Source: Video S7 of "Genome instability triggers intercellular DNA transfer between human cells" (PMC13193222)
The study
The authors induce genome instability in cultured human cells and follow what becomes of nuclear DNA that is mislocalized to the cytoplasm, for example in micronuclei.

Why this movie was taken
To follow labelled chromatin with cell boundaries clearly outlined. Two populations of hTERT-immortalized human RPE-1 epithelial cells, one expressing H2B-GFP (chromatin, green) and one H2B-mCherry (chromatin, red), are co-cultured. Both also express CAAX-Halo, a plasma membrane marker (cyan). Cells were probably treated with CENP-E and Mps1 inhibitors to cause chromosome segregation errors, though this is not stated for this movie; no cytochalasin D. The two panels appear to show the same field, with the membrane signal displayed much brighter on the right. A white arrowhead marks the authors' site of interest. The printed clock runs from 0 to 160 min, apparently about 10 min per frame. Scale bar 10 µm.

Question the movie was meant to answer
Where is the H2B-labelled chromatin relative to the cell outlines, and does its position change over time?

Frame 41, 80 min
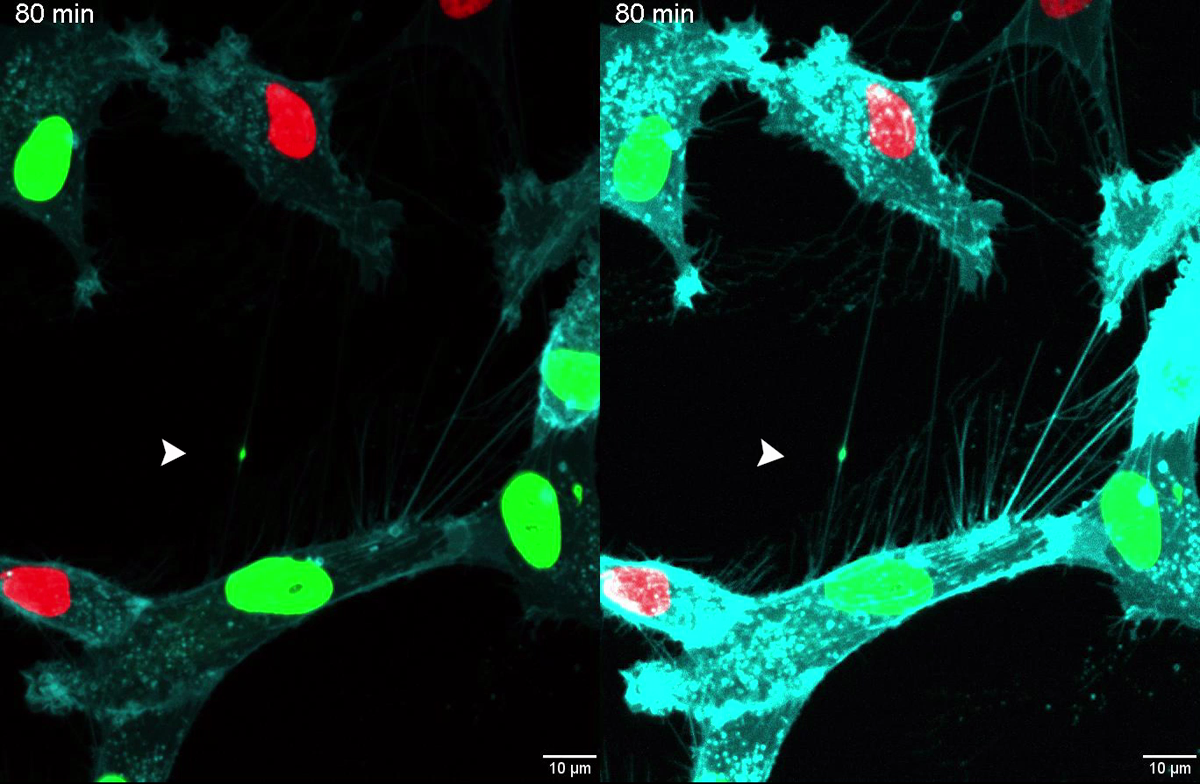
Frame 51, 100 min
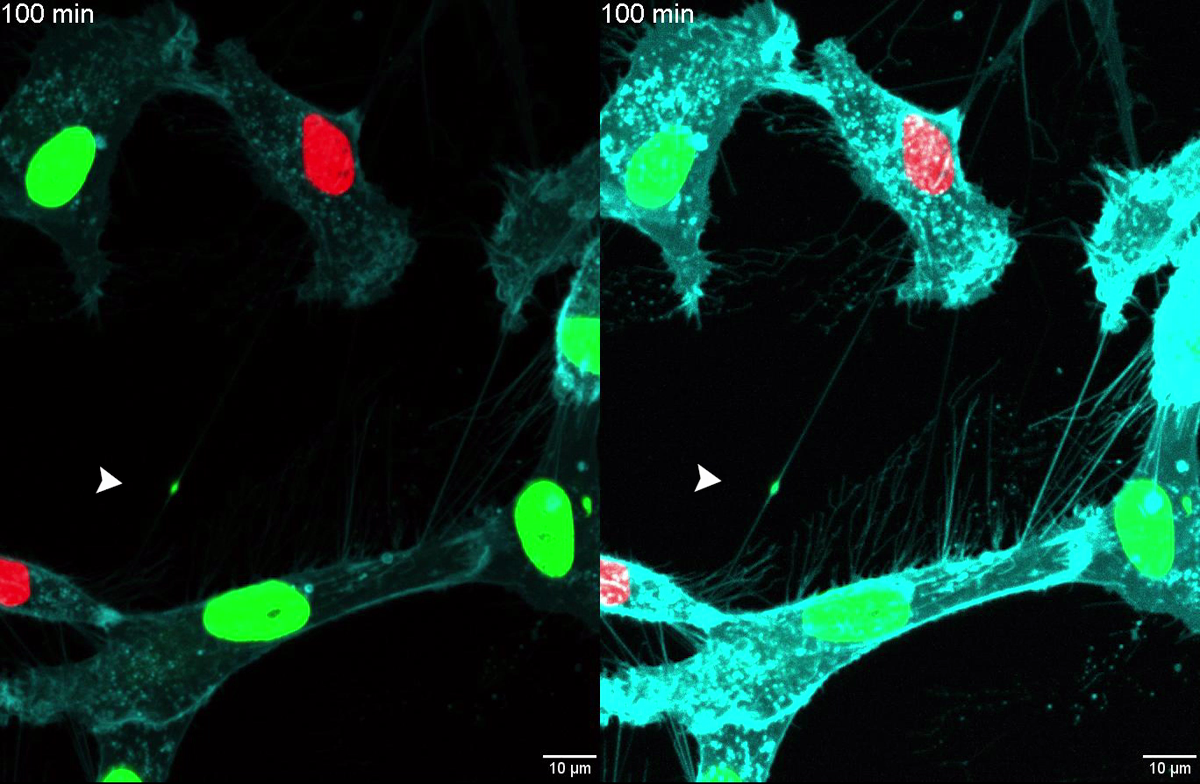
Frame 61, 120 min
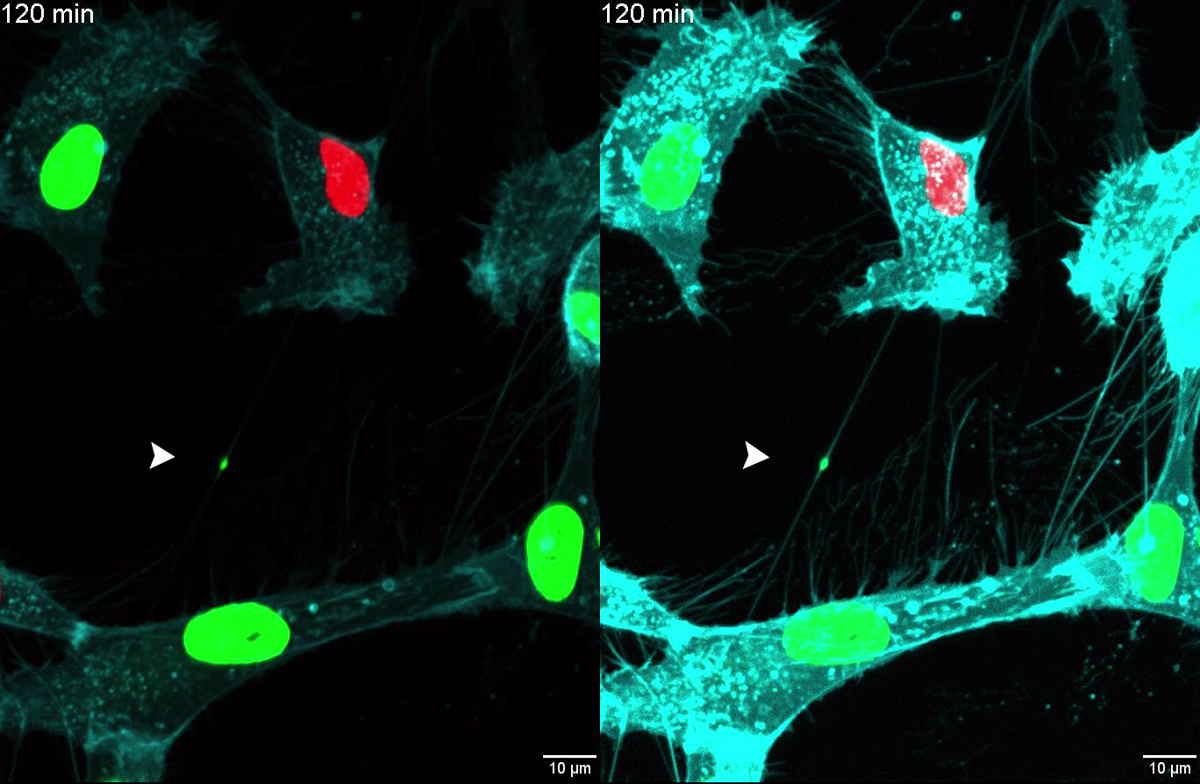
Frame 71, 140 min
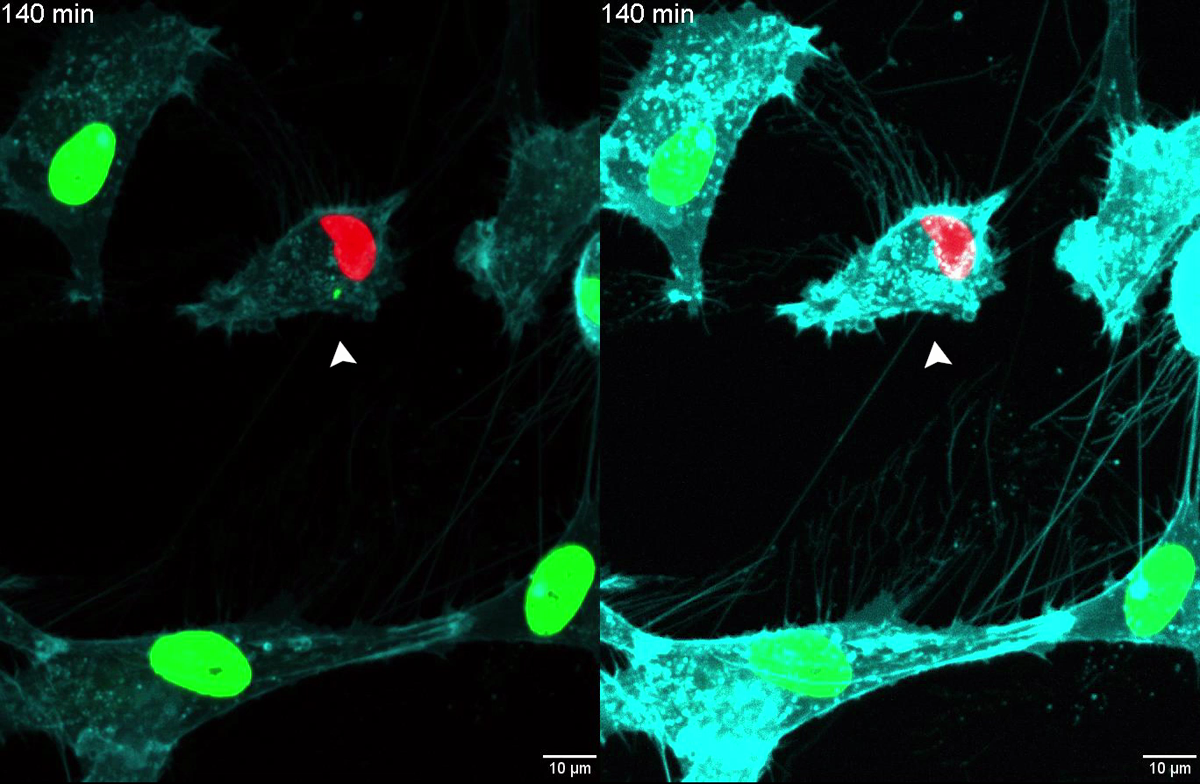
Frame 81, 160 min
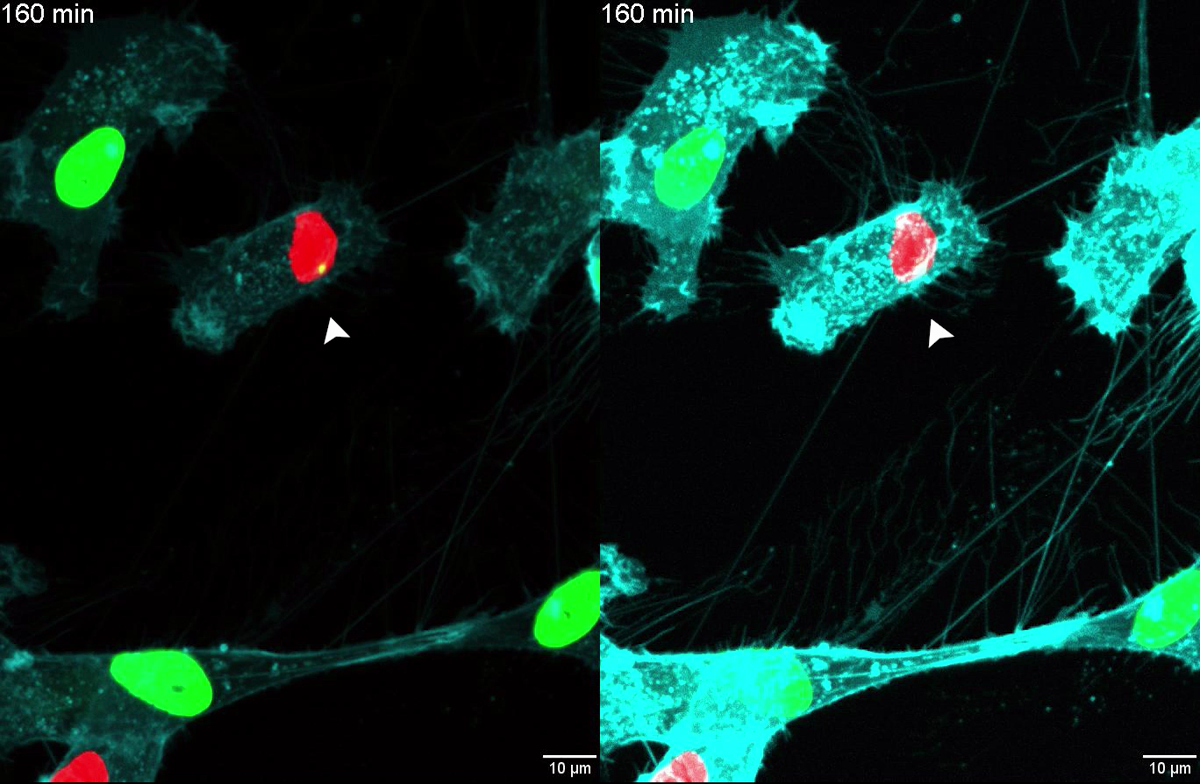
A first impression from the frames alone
H2B-GFP fragment goes from slow, reversing shifts to a crossing of about 34 µm in one 10 min interval. From 40 to 110 min the fragment moves with or along the thread by a few micrometres at a time, in both directions. It then moves about 12 µm along the thread by 120 min and about 34 µm more by 130 min, averaging at least 3 µm/min, while the recipient margin there moves only about 3 µm. The empty thread persists. A passive swelling on a stretched tether would more likely move gradually with the cells. The switch suggests a change of state: engagement of motors, connection to flow in the recipient, or release from a constriction. The cause is not visible, and rapid reeling in with thread replacement is not fully excluded.

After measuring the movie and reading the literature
Slow DNA fragment suddenly crosses between two cells
In one filmed event, a DNA-containing bead crept slowly for about 90 minutes on a thin membrane thread between two human cells, then covered about 33 micrometres into the neighbouring cell within one 10-minute interval; what drove it is not visible.

What drives the crossing, and whether the fragment slid along its tube or the tube was reeled in with it, cannot be tested here. What can be tested is whether the crossing happened.

It did, in one event seen in one pair of images. The file holds 17 real images, 10 min apart. An H2B-GFP fragment of steady size sits on a thin thread between two RPE-1 cells up to 120 min. At 130 min the thread is empty and one particle of similar size lies just inside the H2B-mCherry recipient, where none was before. It moved 33.4 µm along the thread, at least 3.3 µm/min, while the thread's lower crossing moved 0.1 µm, its upper crossing about 5 µm, and thread brightness went from 119 to 111.

The slow phase is less clear than first described. Against the substrate, 4 of 6 steps between 50 and 110 min point backwards. But the donor retreats and the thread sweeps. Measured from the donor body the fragment mostly gains distance, 14 to 33 µm over 70 min, roughly 0.3 µm/min. I therefore withdraw 'parked': it is slow net advance, then a fast step. Over the whole passage the average is roughly 0.5 µm/min, close to the paper's mean (inference).

Recurrence is thin. Of five other movies, only one is a comparable DNA-in-tube test. There DNA crept and then ran, at about 1.6 µm/min under cytochalasin D. So slow-then-fast appears in 2 of 2 measurable events, and a run above 3 µm/min in 1 of 2.

The paper's Fig. S1C appears to show this event, mid-tube at 100 min and at the recipient at 110 min, without comment. The text gives a mean of 390 nm/min in cytochalasin D, with a 99th percentile near 1.4 µm/min. The fast step exceeds that, but if those speeds are whole-passage averages the comparison is unfair. The scale also carries tens of percent of uncertainty.

The nearest independent paper I opened reports nanotube mitochondria up to 8.1 µm/min and puncta near 4.9 µm/min in thin tubes, so the speed is ordinary. What is left as new is one chromatin example of slow-then-fast travel.

Intermittent transport is my best explanation (60%), with tube reeling next (25%). A release after the thread slipped sideways fits the timing, but only 1 of 3 comparable slips was followed by a run. A motor 'change of state' is not shown.

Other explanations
(1) Reeling of the whole tube into the recipient with resupply from the donor: about 25%. For: no membrane mark, and the recipient changes shape at 120-130 min. Against: about 33 µm of tube replaced in 10 min at nearly unchanged lower crossing and brightness, though that does not exclude it.
(2) Release of a snag, or recoil of one of two parallel tubes, after the lower thread crossing slipped 10.1 µm at 110-120 min: about 10%. For: timing in 1 event. Against: of 3 lateral shifts above 6 µm (80-90, 90-100, 110-120 min), only 1 was followed by a fast run; brightness 119 to 111, not halved.
(3) A different particle in the recipient: about 3%. Against: a check census.
(4) Display, splice or drift artefact: about 2%. Against: Fig. S1C shows the same jump. The dark band near y=320 lies at the recipient's lower edge and was not explained; the cell later crosses it.

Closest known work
PMC13193222 (source, opened by passages and figures): same event in Fig. S1C and mean DNA speed of 0.39 µm/min in cytochalasin D; no measurement of this run or of slow-fast switching in the passages read.
PMC11035862 (opened by passages), nearest independent paper: H28 nanotubes, mitochondria median 1.4 µm/min, range 0.8-8.1; Nile Red puncta 0.76 µm/min in TNT1 and 4.86 in thin TNT2. Same: cargo in nanotubes at speeds covering 3.3 µm/min. Differs: not chromatin, no slow-then-fast switch in the passages read.
PMC3310865 (opened by passages): ARPE-19 nanotube bulges moved from one cell to the other; no speed or DNA found in the passages read.
PMC10662051, PMC12937800 (search openings only): runs, pauses and reversals of motor cargo, not in nanotubes.
Left as new: one chromatin event in which a slow phase of roughly 0.3 µm/min is followed by a run of at least 3.3 µm/min without cytochalasin D.

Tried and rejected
Different particle: rejected by the green census. Two parallel tubes with one lost: no halving of brightness, but the neighbouring control thread was too noisy to calibrate that test. Anchor slip as trigger: only 1 of 3 large shifts preceded a run. Stage drift: near zero where registration worked; several values spoiled by cells in the box. Automatic distance to recipient edge: unreliable at 90-110 min, where the thread grazes beside the cell. Automatic centroid in supplement-10 failed (static red dot); its ~1.6 µm/min is read from the kymograph with the bar taken as 25 µm from the Fig. 1B legend. supplement-11 and -14: largest steps about 1.4 and under 1 µm/min from the a check positions where frames are consecutive, with gaps and no visible tube. supplement-12 not tracked. One earlier claim withdrawn: that the bead was 'parked' or 'hovering', since it gained distance from the donor body. No further tests were run for this revision because the call budget was spent.

